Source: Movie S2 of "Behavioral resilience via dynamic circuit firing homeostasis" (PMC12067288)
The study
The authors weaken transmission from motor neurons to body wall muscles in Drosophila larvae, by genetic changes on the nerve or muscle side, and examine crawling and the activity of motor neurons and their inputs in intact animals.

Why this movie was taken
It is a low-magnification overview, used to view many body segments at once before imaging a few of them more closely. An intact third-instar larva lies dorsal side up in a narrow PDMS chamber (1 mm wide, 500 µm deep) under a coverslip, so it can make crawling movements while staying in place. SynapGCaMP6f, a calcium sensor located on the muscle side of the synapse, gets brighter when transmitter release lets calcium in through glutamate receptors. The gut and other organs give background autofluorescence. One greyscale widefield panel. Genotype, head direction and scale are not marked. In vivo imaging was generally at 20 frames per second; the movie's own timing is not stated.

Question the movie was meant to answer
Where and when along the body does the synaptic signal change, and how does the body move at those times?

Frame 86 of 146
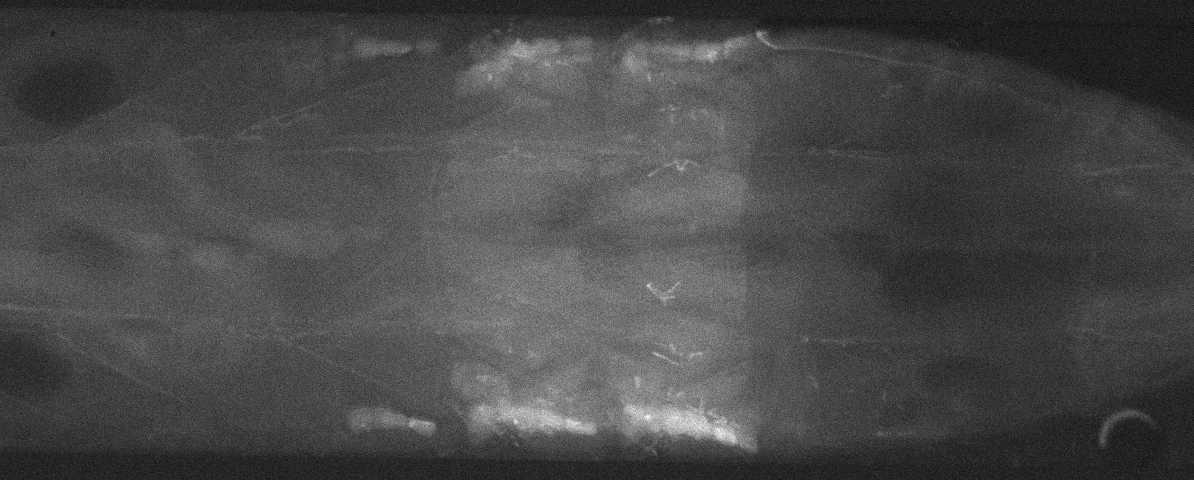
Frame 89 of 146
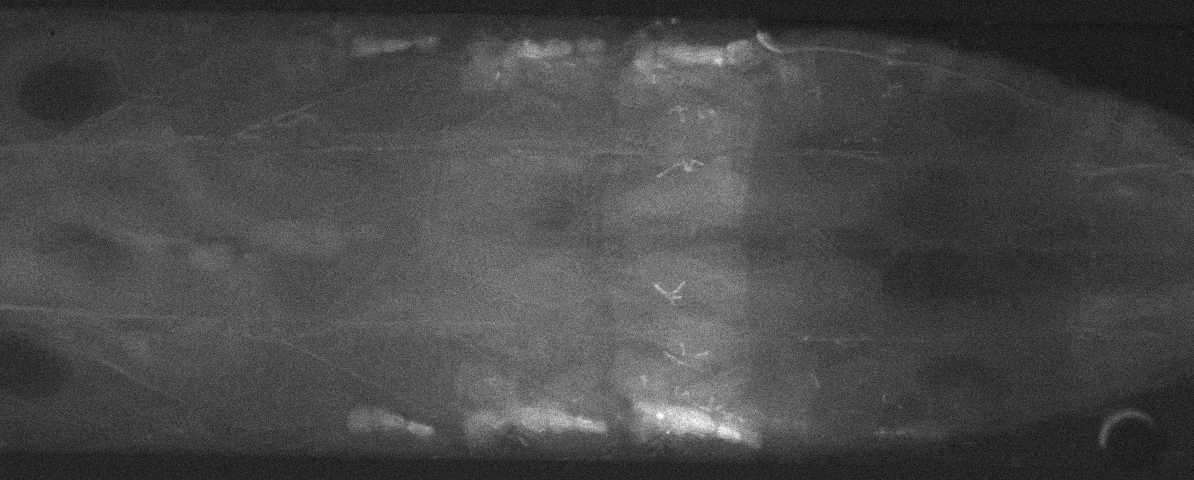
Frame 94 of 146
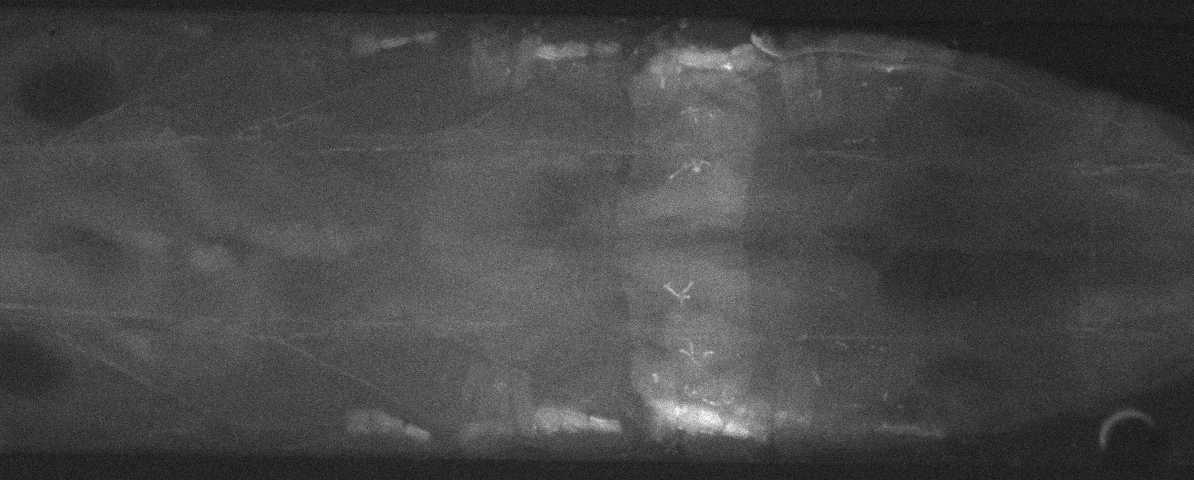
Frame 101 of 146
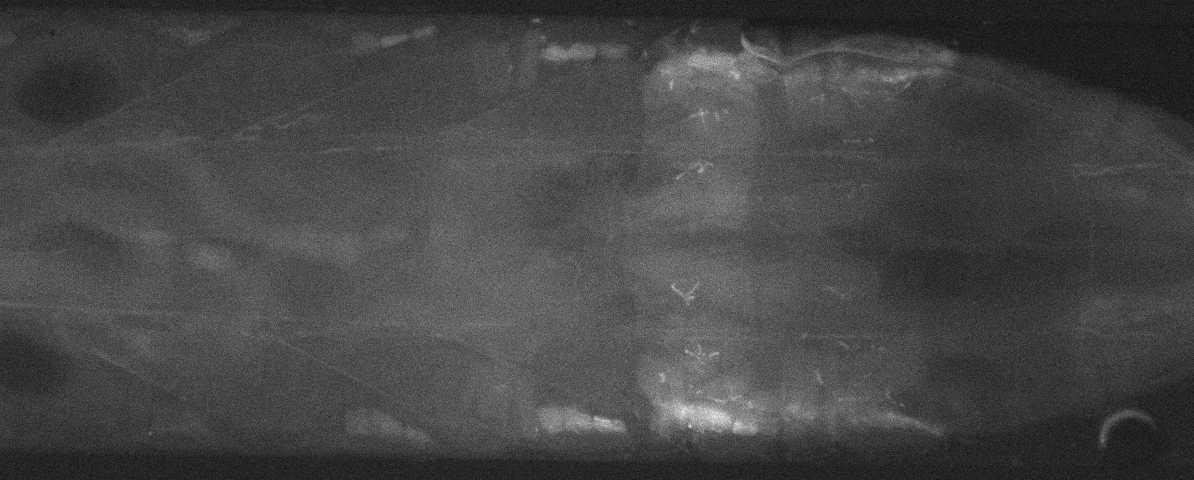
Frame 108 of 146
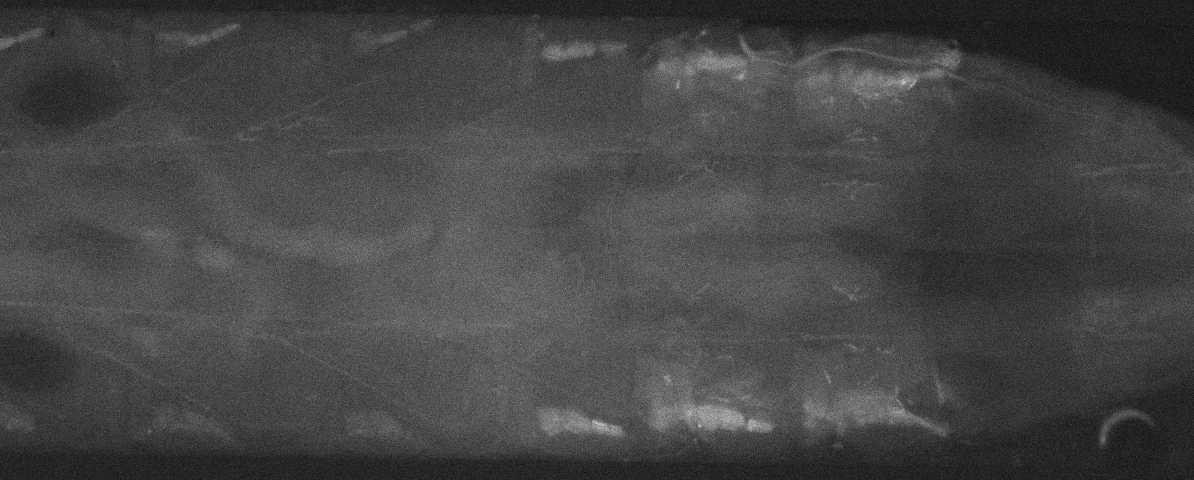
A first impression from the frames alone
Lateral signal plateaus, then switches off quickly, and the third and fourth segments end closer together laterally than dorsally. Seen: the third segment's dorsal junctions are gone by about frame 86, but its lateral patch stays bright to about 117 and is nearly gone by 121-125. The fourth segment's dorsal junctions end around 108, its lateral patch is still bright at 125 and mostly gone by 129. Dorsal endings are therefore roughly 20 frames apart and lateral endings roughly 8. The first segment's relit lateral patches also fade by about 130. Inference: a long plateau followed by a drop within a few frames argues against slow sensor decay as the main reason lateral signal outlasts dorsal signal, which the earlier notes left open. It suggests sustained drive to lateral muscles, perhaps ended by a signal shared across segments as the wave reaches the head end. The wall turning out of view is the main alternative.

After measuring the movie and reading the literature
Side muscles stay active behind the crawling wave
In one crawling wave in each of two fly larva movies, muscles on the sides of a segment kept receiving input after those on the back had stopped, and this extra time was shorter in segments nearer the head, but the side muscles still stopped one segment after another.

What is missing comes first: there is one wave per movie, no identified muscles in Movie S2, no motor neuron recording and no unresponsive marker. The timing below is seen; its cause is inferred.

When a larva crawls forward, each segment's muscles are driven in turn from tail to head. In Movie S2 the bright band over the back of a segment goes dark while patches on both flanks stay lit, in 6 of 6 flank patches measured. The first reader saw these patches hold steady, drop quickly, and end closer together than the dorsal signal.

The timing holds for the third and fourth segments: dorsal signal ends 20-21 frames apart, lateral signal 6-14 frames apart, on 2 of 2 flanks and by two measures. Between the second and third segments it holds at the 10% point on both flanks but not consistently at half height, where one measure gives a lateral lag of 21 against about 18 dorsally. The plateau is weaker. It is clear in one of six patches, sloping in its partner, and slight, short or absent elsewhere.

Slow sensor decay is an unlikely main cause, since dorsal muscle clears in 17 frames and late lateral traces bend downward. Turning of the wall may sharpen the drop, but where measured most of the fall came before the wall moved much. Movie S3 gives a more face-on view: transverse strips stay lit after dorsal muscles go dark and fade in place. They fade smoothly in 3 of 3 segments, so the sharp switch-off does not repeat. The closer endings do: lateral half-height lags are 24-27 and then about 11-14 frames, against 31-33 and 21-24 dorsally.

A stop signal shared across segments is not supported. Lateral endings remain in order on both flanks, and one relit posterior patch never switches off.

Late transverse muscle drive is the ordinary explanation and is already published, by contraction (PMC4980426) and calcium imaging (PMC6994239), with a candidate circuit (PMC6572865). The source paper measures dorsal inputs only, including the delay between their ends.

What may be left as new is small: the lateral excess shrinks toward the head, in 3 of 3 series at the 10% point and 2 of 3 at half height. A faster wave near the head could contribute in Movie S3, where dorsal lags also shorten. In Movie S2 dorsal bouts do not shorten, so simple scaling fits poorly there. Many waves with identified muscles would be needed.

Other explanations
1. Shared switch-off as the wave reaches the head end. For: lateral 10% lags of 6-12 frames, and relit s1 fading at 118-130. Against: endings sequential on 2 of 2 flanks, s1 ends 4-8 frames apart on the two flanks, s0 stays lit, and Movie S3 lateral endings are still 11-27 frames apart at half height. Probability 0.07.

2. Wall turning or leaving focus. For: the patch drifts outward about 9 px during the drop and the wall shifts after about 122. Against: most of the B3 drop comes before that, its sum falls as well as its peak, and Movie S3's more face-on strips fade in place. There is no unresponsive marker to settle it. Probability as main cause of persistence 0.05; contributes to sharpness 0.35.

3. Slow sensor decay. Against: 17-frame dorsal fall, downward-bending late traces. Lateral muscle could buffer calcium differently, untested. Probability as main cause 0.05.

4. Mixture: fibres in one patch end at different times, making a shoulder. For: blobs fade one after another, and single strips in Movie S3 fade without a plateau. Probability that this shapes the plateau 0.5.

5. Synchronous transverse contraction between waves (PMC10409504). Fits s0 and s1 relighting together at about 100-103 on both flanks, not the ordered endings of s2-s4.

6. Wave speeding up toward the head, which would shorten all lags. Against in Movie S2: dorsal half-height duration does not shorten (27-33, 26, 31-33, 36-38 frames for s2-s5), and dorsal end lags do not shrink steadily. For in Movie S3: dorsal lag shortens from 31-33 to 21-24 frames at 50%. Probability that it explains part of the convergence 0.35.

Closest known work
All opened as passages, not in full.

Nearest: PMC6994239. GCaMP in nearly all body wall muscles; muscles 21-23 form the last group in forward crawling, and inactivation is less coherent than activation. Same: late lateral activity. Left as new: comparing lateral and dorsal end lags between segments, which I did not find in the passages read.

PMC4980426: transverse muscles lag longitudinal ones by about 42 degrees, through a GABAergic delay line; same phenomenon, by contraction.

PMC6572865: feedback from the next segment excites transverse and inhibits longitudinal circuits; a possible mechanism.

PMC10409504: lateral transverse muscles contract synchronously across A2-A7, only between waves. Differs: here s2-s4 signals trail the wave and end in order, though the posterior patches relight together.

PMC8134441: Canon neurons end muscle activity in sequence, in backward waves and mainly for longitudinal muscles.

Heckscher et al. 2012 was searched for and not found in the open collection.

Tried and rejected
Whole-flank sums gave a flat stretch only in T2 and T3, and their automatic 'steepest point' often landed at the start of the window, so their decay times are not used. Body-edge tracking jumped between patch and chamber edges. Wide lateral windows in Movie S3 mixed in longitudinal muscle and were replaced by strip minus dark gap; my by-eye strip endings (150, 172, 188) are replaced by measured 10% points. The exponential fit's offset hit its bound in 4 of 6 traces, so its time constants are not quoted.

